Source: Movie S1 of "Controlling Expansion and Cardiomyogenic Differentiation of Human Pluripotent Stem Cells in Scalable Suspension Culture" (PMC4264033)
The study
The authors grow human pluripotent stem cells as free-floating aggregates without a matrix, then treat them with small molecules acting on the Wnt pathway (CHIR99021 for 24 h on day 0, IWP2 on days 3-5) to direct them towards heart muscle cells. They compare culture formats and feeding strategies, up to 100 ml stirred bioreactors.

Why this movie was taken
It shows live aggregates (called embryoid bodies, EBs, once differentiating) from a bioreactor run in which the cells were expanded with cyclic perfusion feeding before differentiation. The line is HES3 NKX2-5 eGFP/w, human embryonic stem cells with GFP reporting the cardiac gene NKX2-5. The first frame is light microscopy (grey) and the last is GFP fluorescence (green), apparently of the same field. Printed scale bar 1 mm. The text cites the movie with day 10 of differentiation, but the exact day is not stated for the file; frame interval and playback speed are not given.

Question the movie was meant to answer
How do the aggregates behave after this differentiation protocol, and is the NKX2-5 reporter expressed in them, and in how many?

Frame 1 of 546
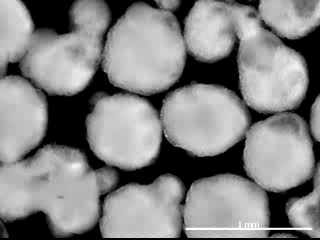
Each body here is an embryoid body: thousands of human embryonic stem cell descendants held together by their own cell-cell adhesion, without a matrix. CHIR99021 activated Wnt signalling on day 0, which in other work pushes pluripotent cells towards mesoderm; IWP2 then blocked Wnt ligand secretion, which favours cardiac progenitors. Cells that take this path switch on NKX2-5, and in this line that locus drives GFP. As such cells mature they assemble sarcomeres, cycle calcium and couple through gap junctions, so a whole aggregate can contract as a unit. The movie can therefore test function, as beating, and identity, as reporter expression.

At this moment the aggregates are intact, with smooth, well-defined margins. Many are compact and about 0.6-0.7 mm across, large enough that oxygen reaching the core could be limiting, though nothing here shows necrosis. Others carry buds or are joined by tissue bridges, probably because aggregates fused in suspension or tissues within them grew unevenly. Several have darker, sharply bounded patches against the bright, light-scattering tissue; these may be thin-walled, fluid-filled cavities, suggesting that not all of the tissue is uniform. A single unlabelled frame cannot reveal contraction or which cells are cardiac.

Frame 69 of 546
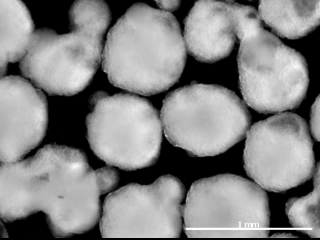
The embryoid bodies are beating: most contract and recoil at least once over this interval, each on its own schedule. The two-lobed body shortens near frame 35, the teardrop near 43, the large round body beside the two-lobed one near 46, and the small round body bridged to the teardrop near 32. Margins travel about 5-15 µm, pulled over within some 4-6 frames and returning more slowly. Fast onset and slower recovery fit cardiomyocytes shortening as calcium activates their sarcomeres, then relaxing as it is cleared while passive tissue springs back. Growth or fusion would take hours and would not reverse.

Contractile activity is unequal. The ovoid body stays still, the budded aggregate is quiet after the first few frames, and the large round body next to it contracts once, near frame 55. These bodies may be in long pauses, or hold fewer or less mature pacing cells.

The bridged pair contracts about 11 frames apart, so the bridge may not carry a shared electrical beat. Without the GFP channel, NKX2-5 expression is unknown.

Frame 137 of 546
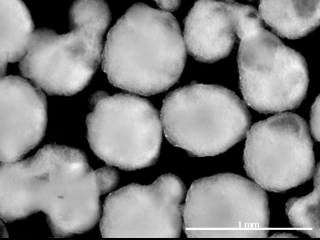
The embryoid bodies keep beating, and several now show a regular rhythm. The two-lobed body contracts near frames 84 and 127 and the teardrop near 86 and 130, so each repeats about every 43 frames. The small round body joined to the teardrop contracts near 82 and 132, about 50 frames apart. Different intervals on the two sides of the bridge mean the pair is not driven one-to-one by a common pacemaker, although in other work fused cardiac tissue can become coupled. The bridge tissue may contain too few conducting cardiomyocytes.

The budded aggregate resumes after a long pause, contracting near 93 and again near 136, and its bud swings by more than 10 µm. The compact body with the small bud contracts at about 67-77 and starts another contraction near 135. Smaller nudges of the same body near 46 and 98 coincide with beats of the large round neighbour pressing on it, so part of its motion is passive.

The dark patch in the two-lobed body fades during each contraction and returns as it relaxes; its faintness in the current frame is contraction. The ovoid body still does not move measurably.

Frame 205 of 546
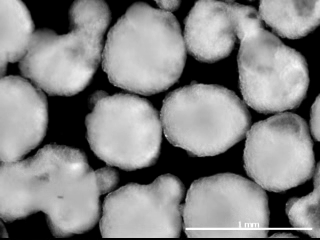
The embryoid bodies go on contracting as separate units, each with its own interval. The two-lobed body beats near frames 168 and 205, the teardrop near 170 and 206, the budded aggregate near 177, the bridged small body near 183 and the large round one near 151 and 204. Intervals in this field range from about 32 frames in a cavity-bearing body at the field edge to about 65 in the compact body with the small bud. Touching bodies with different intervals cannot share one pacemaker, so each probably has its own group of spontaneously firing cardiomyocytes.

The current frame catches several phases at once. The two-lobed body is just starting to shorten, while the compact body with the small bud has been contracted since about frame 197, its free margin pushed out by up to about 10 µm. Contraction at nearly constant volume displaces tissue outward in one place as it draws it in elsewhere. The ovoid it touches stays still, which also rules out drift or flow.

The fused aggregate, which contracted near 47 and 104, shows no beat in this stretch, so some bodies beat irregularly.

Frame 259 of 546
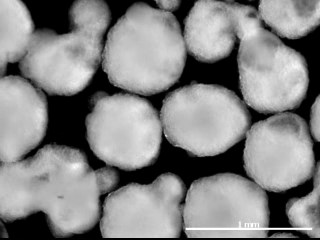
Beating continues throughout this stretch, so the shape changes are contractions with elastic recoil, not slow remodelling. The budded aggregate contracts near frames 216 and 255; its bud swings by roughly 13 µm, the largest displacement of any lobe measured, and settles back over about 25 frames. The two-lobed body shortens at about 205 and 245 and is relaxing in the current frame, so its dark patch is regaining contrast. The teardrop beat near 251, and the large round body has just begun another beat. These phases differ because the bodies fire independently.

The compact body with the small bud relaxes after about frame 215 and then rests; its earlier contractions came about 65 frames apart, so being quiet here is only its pause. The round body with a cavity under one margin makes a single small twitch near 227, the first I can detect in it, while the fused aggregate beats again near 214. The ovoid alone has not moved measurably in transmitted light.

The interval is therefore specific to each body, in frames; the real rate needs the playback speed. Movement does not identify the NKX2-5-positive cells.

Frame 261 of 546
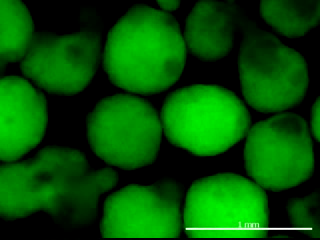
The recording has switched to GFP in the same field, so this is stored reporter becoming visible, not NKX2-5 turning on now. Every embryoid body in view has signal above background, most strongly the ovoid and some large round bodies, so cells along the cardiac path appear to be present in all of them. The fraction of positive cells cannot be read, because widefield brightness sums thickness, cell number and expression per cell.

The reporter is uneven within bodies. The two-lobed aggregate's smaller lobe and the bridge look solid in transmitted light yet are nearly dark, and the budded aggregate's bud is dim; these probably hold mostly NKX2-5-negative tissue, perhaps other lineages. The suspected cavities are also dim, one with a faint labelled rim, which fits fluid or thin tissue inside a cellular wall.

This supports a cardiac source for the earlier movements, although NKX2-5 also marks progenitors and does not itself prove beating.

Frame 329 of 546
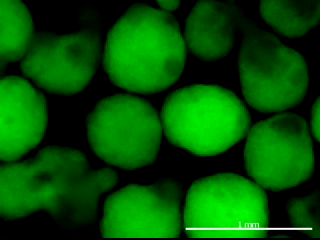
The embryoid bodies keep beating while their NKX2-5 reporter stays constant, so the fluorescence part is a live recording. The large round body contracts near frames 271 and 319, about 48 apart and close to its earlier interval of 52, and the two-lobed body near 308. The brightest and weakest bodies keep their levels to within about 2%. That is expected, because eGFP is a long-lived protein that builds up over hours to days, so its level does not follow each beat.

The ovoid, still throughout the transmitted-light part, now contracts near frame 298 and relaxes near 316. One of the most strongly labelled bodies is thus contractile too; its earlier stillness was a pause or sub-threshold state. Excitation light, warming or handling between channels could have started it, but nothing here shows which. The budded aggregate, in contrast, beats only once, near 293, where it had been contracting about every 40 frames.

My earlier reading that NKX2-5-positive cells appear to be in every body is less secure for the dimmest ones, where autofluorescence or scattered light could contribute and no reporter-negative control is shown.

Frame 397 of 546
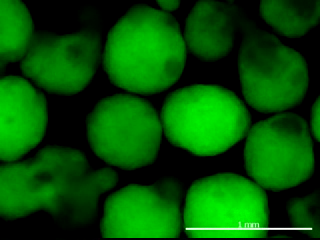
The embryoid bodies continue to contract independently beneath an unchanged reporter pattern. The large round body beats near frame 366, the two-lobed body near 354, the teardrop near 345 and 380, and the ovoid near 359, about 61 frames after its first contraction. The half-visible body at the field edge, which earlier beat about every 55 frames, now contracts near 352, some 72 after its last. The budded aggregate waits until about 391, almost 100 frames after its previous beat.

The bodies have therefore changed tempo in different directions since transmitted light: the teardrop and large round body are slightly faster, and the budded and edge bodies slower. A change in playback speed would shift them all alike, so the difference probably lies in their own pacemaking cells, which can respond unequally to temperature or excitation light; that cause is a guess.

The NKX2-5 signal keeps the same ranking between bodies, without fading or brightening with each beat. Accumulated eGFP reports which tissue has taken the cardiac path, while moving margins report its contraction.

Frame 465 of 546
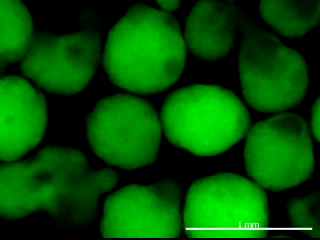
The embryoid bodies are still beating, with shallow contractions that recover fully. The large round body contracts near frames 412 and 460, the two-lobed body near 400 and 446, the teardrop near 419 and 455, and the ovoid near 426. The compact body with the small bud, almost quiet in fluorescence so far apart from small nudges, makes a clear contraction at about 450-458. The edge body beats near 429 and the budded aggregate not at all. Regular, pausing and rare beaters thus lie side by side, as expected if each aggregate depends on its own spontaneously active cells.

The reporter map still bears on tissue health. In the compact bodies, brightness rises from the rim inward and levels off towards the centre, as thickness would predict, with no large dark core. Nothing here supports the oxygen-starved, dying centre I raised at the start. It does not exclude one: tissue this thick scatters light, and labelled cells in the outer layers could mask a reporter-poor interior.

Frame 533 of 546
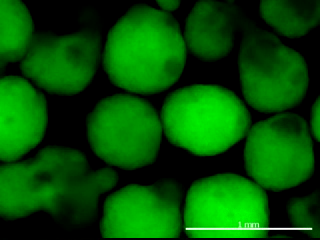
The embryoid bodies go on contracting, and even a rarely active one joins in. The large round body next to the budded aggregate, still since a single contraction near frame 55, contracts near 508 and recovers slowly. The ovoid beats near 514 after a gap of nearly 90 frames, longer than its previous intervals of 60-70. The other large round body contracts near 509, the two-lobed body near 490, and the budded aggregate near 482. The edge body has stayed quiet since about 430, so its rhythm has lapsed.

The aggregates also differ in reporter level. The ovoid is about 1.5 times as bright as the round body touching it, though both are roughly 0.6-0.65 mm across. Projected size is therefore unlikely to explain the gap; the ovoid probably holds more NKX2-5-positive cells or more eGFP per cell. If so, bodies sharing the same stirred medium, CHIR99021 and IWP2 still responded unequally, perhaps through differences in starting cell state, local signalling or fusion history.

Two of the brightest bodies are thus among the slower or rarer beaters, so reporter level does not predict beat frequency here. The percentage of positive cells would need dissociation and flow cytometry.

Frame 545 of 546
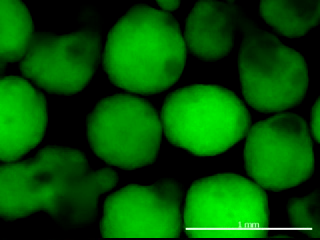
The embryoid bodies end the movie still active, with the same NKX2-5 pattern. The two-lobed body begins another contraction near frame 535, about 45 frames after the last, and is still contracted in the final frame; its displaced margin is part of a beat. The ovoid and the large round body near the budded aggregate have been recovering from their recent contractions, while the budded and edge bodies rest.

The final map separates reporter level from contractile rhythm. The teardrop is clearly dimmer than the ovoid, yet beats about every 37 frames in fluorescence against about 60-90 for the ovoid. eGFP reports accumulated NKX2-5 expression, whereas rate depends on which cells fire spontaneously, and visible shortening on sarcomere maturity, electrical coupling and how readily the tissue deforms. A partly hollow body could therefore move readily with fewer cardiac cells, while a dense, strongly labelled one resists its own contraction. That mechanical link is a guess, but both bodies contract while the reporter itself is being imaged.

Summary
Embryoid bodies are self-adhering masses of stem cell descendants. Activating and then blocking Wnt steers many cells towards heart; they switch on NKX2-5, then build sarcomeres that shorten with each calcium rise. Times are frame numbers, because the playback speed is unknown.

In transmitted light (frames 1-259), the bodies stayed intact and in place, the whole compact ones about 0.6-0.7 mm across, some budded, bridged or possibly hollow. Nearly all contracted and recoiled, moving margins by about 5-15 µm with a fast onset and slower return. Many repeated regularly: about every 32 frames in the fastest, 42 in the two-lobed and teardrop bodies, 52 in a large round one and 65 in the compact body with a small bud. Others paused or twitched once; the ovoid alone did not move measurably.

By frame 261 the GFP channel revealed reporter already accumulated, strong in compact bodies and weak in several buds and suspected cavities. Brightness then held within about 2%, while beating continued to frame 545. The ovoid now contracted near frames 298, 359, 426 and 514.

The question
Largely answered for this field. The aggregates remain intact and beat spontaneously, each with its own rhythm. Even touching or bridged bodies differ in interval (about 42 against 50 frames across one bridge), so there is no common pacemaker. Every clearly measurable body moves at least once, though some small motions are pushes from neighbours and the evidence is weak for the round body with one marginal cavity.

Reporter expression is clear: frames 261-545 show signal above background in every main body in view, strongest in the ovoid and large round ones. The dimmest remain uncertain without a reporter-negative control. One field cannot represent the bioreactor, widefield brightness cannot give the percentage of positive cells, and the beat rate in real time cannot be given.

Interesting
1. Several buds and lobes are almost reporter-free yet move with each beat: the bud of the budded aggregate swings by about 13 µm. They are probably passive tissue swung by labelled neighbours, from late fusion of unlike aggregates or outgrowth of another lineage. The motion is clear; the cause is a guess. Mixing differently tagged aggregates, lineage staining and calcium imaging of the bud would test it.

2. Between channels the bodies changed tempo in opposite directions: the teardrop went from about 42 to 37 frames per beat, the budded aggregate from about 40 to 95, and the ovoid started. A playback change cannot do this. Excitation light, temperature or spontaneous variability could. Alternating illumination on the same bodies would separate these.

3. The brightest bodies are not the fastest beaters: the ovoid and the large round body next to the budded aggregate contract slowly or rarely, while the dimmer teardrop is fast. Reporter level may not track pacemaking or contractile maturity. With so few bodies, confidence is low. Calcium imaging with matched GFP, and sections stained for pacemaker and sarcomere markers, would test it. A round, reporter-poor spot in one large body has no transmitted-light counterpart and also needs sectioning.

